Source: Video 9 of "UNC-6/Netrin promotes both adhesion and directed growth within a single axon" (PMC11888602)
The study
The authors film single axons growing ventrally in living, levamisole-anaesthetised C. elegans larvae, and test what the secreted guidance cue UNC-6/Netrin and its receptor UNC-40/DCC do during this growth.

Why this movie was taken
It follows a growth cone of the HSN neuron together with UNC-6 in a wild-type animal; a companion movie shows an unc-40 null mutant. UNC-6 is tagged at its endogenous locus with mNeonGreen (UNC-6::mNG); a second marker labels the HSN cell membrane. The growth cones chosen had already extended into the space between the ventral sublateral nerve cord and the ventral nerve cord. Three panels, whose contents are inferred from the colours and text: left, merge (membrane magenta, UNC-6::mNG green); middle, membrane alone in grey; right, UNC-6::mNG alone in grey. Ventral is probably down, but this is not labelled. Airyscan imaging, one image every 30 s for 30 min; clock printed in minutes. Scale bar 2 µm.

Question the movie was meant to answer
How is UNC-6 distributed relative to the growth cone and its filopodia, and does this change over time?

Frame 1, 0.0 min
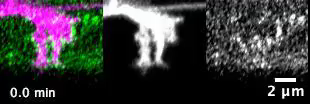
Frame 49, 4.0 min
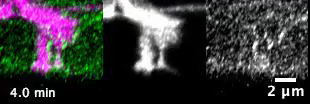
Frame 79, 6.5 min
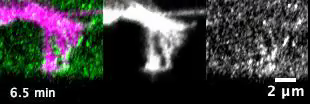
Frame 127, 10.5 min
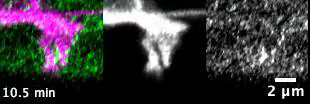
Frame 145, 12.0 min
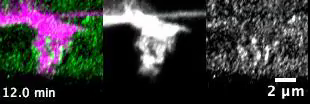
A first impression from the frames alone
UNC-6 forms edge-following streaks that redraw HSN's changing outline and stay enriched for 30 min. Frames: UNC-6::mNG is about twice as bright along HSN's edges as in nearby tissue throughout. The signal often forms elongated streaks parallel to the membrane, clearest at 12.5, 18, 21-22, 24.5 and 28-30 min, whereas puncta away from the cell rarely line up. When an edge changes shape (wedge at 23.5, lobe at 24.5, knob at 28), streaks reappear on the new edge. Knowledge: UNC-6 is secreted ventrally and UNC-40 binds it. Inference: HSN locally concentrates the cue on its own surface, probably through UNC-40, and may turn it into a substrate-like adhesive coat. A fixed matrix pattern fits less well. The earlier comparison with the unc-40 null, which lacks this enrichment, agrees but is one animal with a thinner process.

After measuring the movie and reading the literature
Netrin rim follows the moving HSN growth cone
In this one wild-type worm the guidance cue UNC-6 is about twice as bright along the growing neuron's edge as in nearby tissue at all 61 time points and follows that edge within minutes; the one movie without the receptor UNC-40 shows no such rim, and the source paper already reports both facts.

Tests that would show cause cannot be run on these movies: removing UNC-40 from HSN alone, imaging an inert secreted protein, or seeing UNC-40 and UNC-6 together. What follows is one wild-type and one unc-40 growth cone.

UNC-6 is enriched along the wild-type HSN edge. The edge is brighter than nearby tissue and than a mirrored control outline at 61 of 61 time points, averaging 2.04 times distant tissue. The excess is found on both flanks (61/61 each), in the cleft (56/56) and on bottom edges (54/55). The right flank is brightest (above the left at 60/61), but the left flank does not beat the bottom edges (31/55), so I drop my earlier suggestion that flanks generally exceed tips.

The rim follows the cell over minutes. Tissue into which the edge advances brightens at 23/29 time points over 1 min and 28/37 over 2 min; abandoned edge dims at 17/25 and 26/33, to near the level of surrounding tissue. These windows overlap. At 30 s the test shows nothing (6/12 and 3/6), and whole-outline registration barely separates old from current edge. Streaks align with the edge more than a simulated uniform coat at 52/61 time points, a modest effect (0.33 against 0.17). Their individual turnover cannot be separated well from image noise.

The unc-40 cell never reaches the lowest wild-type value (0/43 above 1.6; mean 0.94). In narrow processes UNC-6 exceeds tissue at 43/43 wild-type and 6/43 unc-40 time points. Leakage is unlikely: the saturated cell interior is darker than tissue in green, and the paper's untagged control is low.

UNC-40-dependent capture is therefore the best explanation. Direct binding by HSN's own UNC-40 is inferred. The first reader's adhesive coat is not supported: little cue stays behind, and edge brightness does not predict movement, though adhesion itself was not tested. Trapping in narrow space and a whole-surface coat remain possible.

The source paper already reports the centre of this finding: UNC-6 decorates the growth cone periphery, its foci change in about a minute, and they fail to associate with unc-40 growth cones, with five animals per genotype; it concludes that UNC-40 captures UNC-6 clusters. The same principle is known in the fly visual system. What is left is a contour measurement and a hint, in one cell, that the cue travels with the edge and leaves no clear trail. Real, mostly known, modest interest.

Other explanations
1. Bleed-through: about 2%. Green in the saturated body is 63 v 82 outside; the saturated unc-40 cell has no rim; the untagged control is low.
2. Misregistration or optical edge effect: about 3%. Peaks sit at the membrane on both opposing flanks. It could still contribute to the right-left difference.
3. Fixed matrix pattern the cell follows: about 7%. Over 1-2 min abandoned edge dims (17/25, 26/33) and advanced edge brightens (23/29, 28/37); but the 30 s test is uninformative.
4. Cue trapped in narrow space around a lobed growth cone: about 10%. Cleft is bright (56/56), as this predicts, but exposed flanks are too (61/61). The unc-40 cell has no cleft, and no inert secreted protein was imaged.
5. Whole-surface coat seen as a rim in section: perhaps 50%, not tested. It changes geometry, not the capture explanation.

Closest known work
Nearest: PMC11888602, the source (opened): same enrichment, same UNC-40 dependence, same movie. Left as new: only the profile, the 1-2 min following, and no clear trail on abandoned ground, in one cell.
PMC3398394 (opened): NetB held in medulla layer M3 by Frazzled on target neurons; same capture, static layer. It cites Hiramoto 2000 and Smith 2012, which I did not open.
PMC6605669 (opened): proposes UNC-40 captures UNC-6 on PVD dendrites, from genetics.
PMC11760026 (opened): membrane-anchored UNC-6; could not detect tagged UNC-6 fluorescence.
PMC5108592 (opened): Fra promotes R8 attachment; no ligand edge imaging in passages read.
PMC10875621 (search abstract only): DCC-netrin adhesion clutch.

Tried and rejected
Flank-over-tip enrichment: row-matched test failed for the left flank (31/55). Single-streak turnover: edge autocorrelation is close to tissue noise. Edge brightness predicting movement: none. Late rise of edge UNC-6: denominator effect. 30 s following: 6/12 and 3/6. Whole-contour registration: hardly separates. Unregistered footprints: vacated 61-74 and about-to-be-occupied 63-82 v 52 never occupied, so ground about to be occupied is also bright; positions not matched. Row-normalised unc-40 profile: values of 2-4 inside the cell from few reference pixels, replaced by raw band ratios.

